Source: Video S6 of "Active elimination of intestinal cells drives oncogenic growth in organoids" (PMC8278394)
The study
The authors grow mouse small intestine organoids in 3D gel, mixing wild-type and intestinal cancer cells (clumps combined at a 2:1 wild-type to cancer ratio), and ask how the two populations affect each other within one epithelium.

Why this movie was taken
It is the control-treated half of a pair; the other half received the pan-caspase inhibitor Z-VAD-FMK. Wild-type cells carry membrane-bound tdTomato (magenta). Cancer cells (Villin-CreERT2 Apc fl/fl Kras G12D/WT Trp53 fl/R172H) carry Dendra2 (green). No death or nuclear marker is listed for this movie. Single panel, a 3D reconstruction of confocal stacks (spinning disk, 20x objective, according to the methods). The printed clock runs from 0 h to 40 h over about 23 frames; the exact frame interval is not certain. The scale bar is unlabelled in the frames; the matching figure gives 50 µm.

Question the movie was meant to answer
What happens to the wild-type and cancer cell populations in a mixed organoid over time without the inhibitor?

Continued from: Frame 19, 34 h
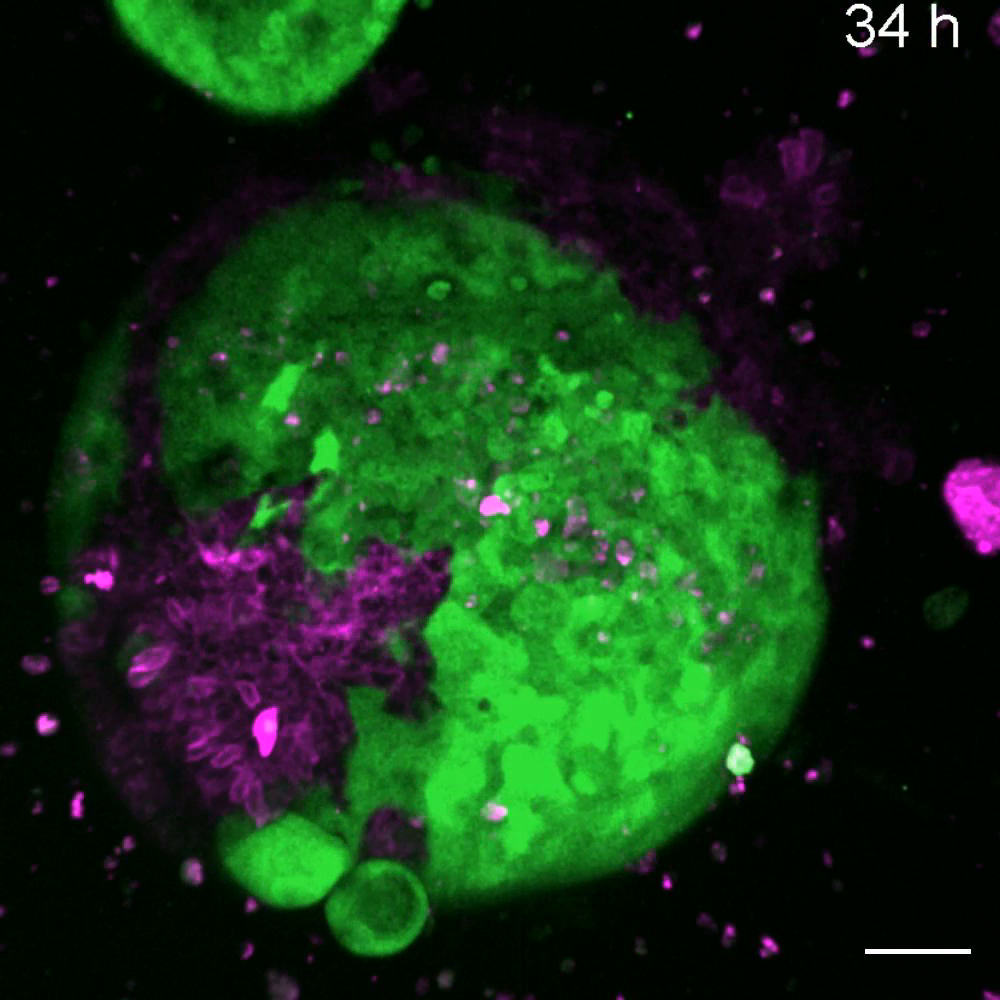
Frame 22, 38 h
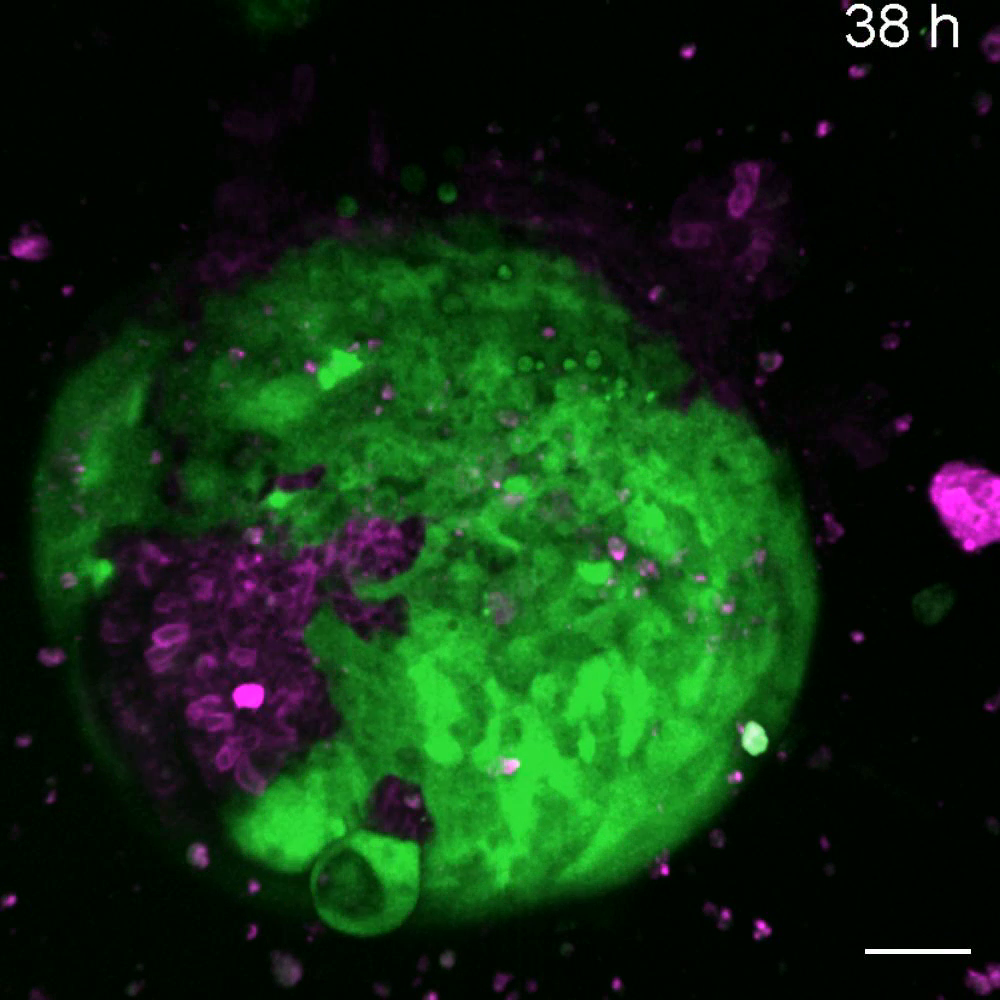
Cancer cells are breaking the wild-type patch into pieces. The lower tongue's tip moves about 35 µm, roughly half of which is shared displacement, since a bright wild-type cell body moves the same way by about 18 µm. From 35 h the small cancer group enclosed in the spur opens toward the sheet, and by 37 h it joins it as a second tongue above the spur; by 38 h the two tongues leave the spur almost cut off. Cancer cells also surround a sliver on the opposite flank by 37 h and nearly close the wild-type strip between the central sheet and the far-flank cancer sheet. Invasion along cell contacts would divide the patch this way; cell loss or depth changes could contribute.

The bright wild-type body rounds from elongated to compact and shrinks by about a third in area, as a dying or extruding cell might, but it stays within the patch. Luminal fragments do not surge, so the fate of the lost cells remains open.

The patch loses about a third of its visible area while the organoid's width holds near 370 µm. The cancer sheet's upper edge draws in another 15 to 20 µm as its lower edge moves slightly outward, so continued rolling or slight shrinkage does not account for the splitting. The neighbouring cancer organoid retreats abruptly after 35 h, consistent with collapse.

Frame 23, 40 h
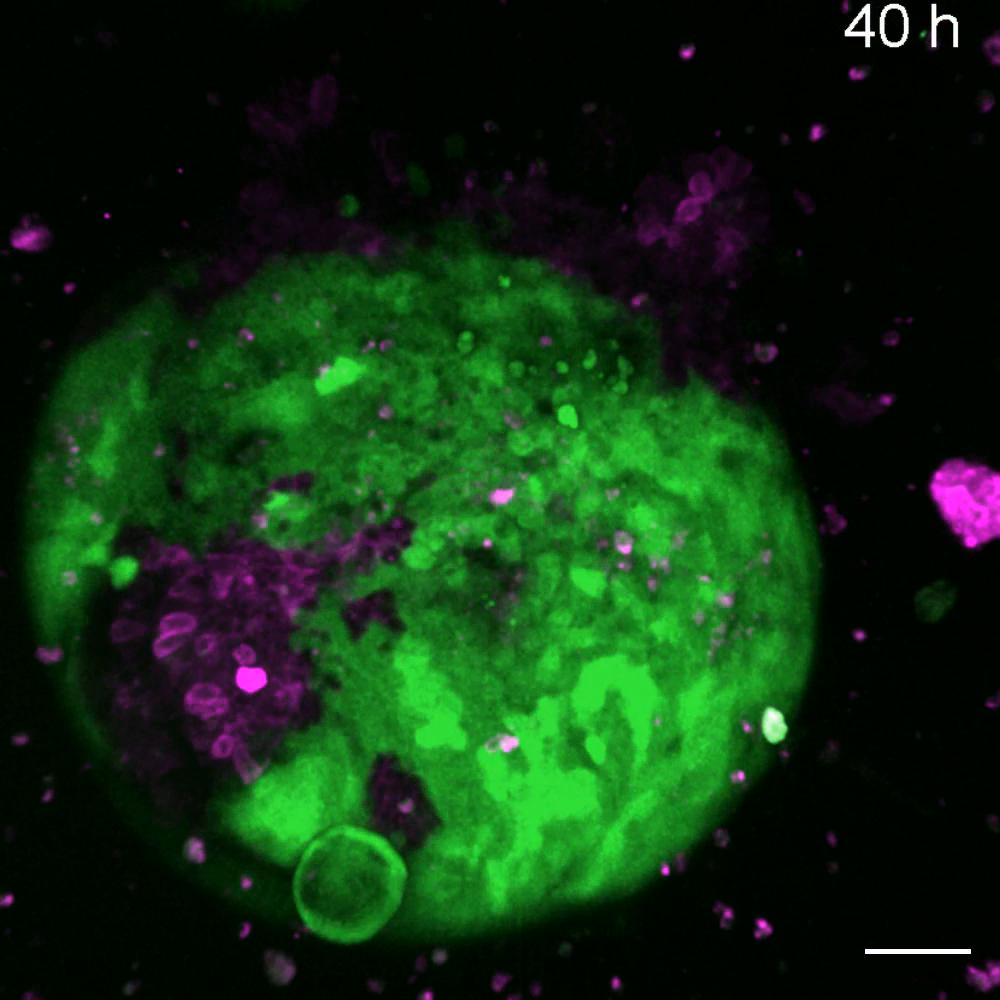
Cancer cells finish cutting off the wild-type spur, leaving it as an angular island about 30 µm across inside their sheet. The two cancer tongues now join behind it, and the wild-type arm above thins to roughly half its width. The main patch's flank retreats by about 10 to 15 µm and turns ragged, with small dark remnants beside it, and the patch loses about a fifth of its visible area. The organoid barely changes size, so recoil cannot explain this; cancer cell invasion combined with wild-type displacement or loss probably can.

Isolation does not mean immediate elimination: a wild-type island beside the small cancer cyst persists and looks longer, perhaps uncovered as that cyst rounds up into a thin-walled sphere, probably by filling with fluid. This island is probably the cluster that cancer cells had enclosed by 13 h, which would mean it has survived more than a day. The bright wild-type body also stays in the patch. A dim wild-type bud with tall and rounded cells still projects from the far margin, so crypt-like form is not wholly lost.

Over 40 h, cancer cells gained territory while wild-type tissue fragmented without disappearing. Some tdTomato bodies change, but without a clear surge, so caspase dependence must be tested against the Z-VAD-FMK movie.

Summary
Wild-type and cancer cells share one closed epithelium, so they compete for the same wall while luminal fluid and neighbouring cells deform both. From 0 to 17 h the organoid inflates from roughly 235 to 370 µm, with a brief shrinkage at 12 h, probably mainly by fluid secretion, and both populations stretch. Cancer sheets join as the wild-type tongue between them retracts by 13 h. By 21 h a large cancer sheet borders narrowed, aligned wild-type cells, although the main wild-type patch still forms ordered rows and a crypt-like palisade. Between 21 and 29 h the cancer sheet widens while organoid width no longer rises. From 30 h the organoid rolls, with at most slight deflation; cancer cells cover the former rosette's bay and send tongues into the main patch's flank. By 40 h that patch has lost more than half of its 30 h area and small wild-type islands are isolated, but a dim wild-type bud persists at the margin. Cancer growth, invasion along cell contacts, and wild-type compression or loss probably act together. Rotation, tilt and depth also alter what is visible.

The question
The movie answers this partly. Without the inhibitor, cancer cells rise from roughly two fifths to four fifths of the visible tissue; wild-type tissue first expands, then shrinks and fragments but persists. The comparison of 0, 21 and 40 h shows the overall shift; 34 and 40 h show the splitting most clearly. Organoid width is similar at those last two times, and rolling turns the patch more face-on, so neither deflation nor tilt alone explains the late change. The movie does not show how most wild-type cells are lost, or how many. Rounded tdTomato fragments are present from 0 h; their area over the sheet rises after 14 h, while the sheet itself enlarges, and declines after 34 h. One extrusion candidate appears at 18 to 19 h, but no death marker is listed. In the Z-VAD-FMK movie, wild-type tissue expands several-fold and remains the majority at 40 h, which fits caspase-dependent loss. That is one organoid with a different starting layout, so replicates are needed. The same group reports elsewhere that wild-type intestinal cells are eliminated through JNK and apoptosis, and that blocking apoptosis blocks this competition (PMC11068562).

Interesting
1. A small cancer cyst beside the wild-type patch is hollow until 24 h, has no visible lumen and is distorted by 29 h, and is a smooth lobe against the sheet at 40 h. It may have fused, adding cancer territory without division. Confidence is low to moderate; differently coloured cancer clones and z-sections would test it.

2. Wild-type membranes in the main patch dim by nearly half between 21 and 40 h, whereas debris in the gel dims by about a quarter, wild-type tissue in the inhibitor movie hardly dims after 20 h, and a wild-type body nearby stays bright. Bleaching alone therefore fits poorly; thinning, declining health or greater depth could explain it. Confidence is low to moderate. Depth-corrected tdTomato and a viability dye would separate these.

3. Wild-type crypt-like order fades before the tissue disappears: the 21 h palisade becomes irregular by 29 h, and rounded, bright-outlined cells stand out by 40 h, although one marginal bud survives. Wild-type cells may be losing crypt identity or preparing to extrude, but compression is an alternative. A fetal-like switch is reported for wild-type cells in such mixed organoids (PMC11068562). Confidence is moderate for the disorder, low for its cause. Live Lgr5 and caspase reporters, with lineage and fetal-like marker staining, would test this.

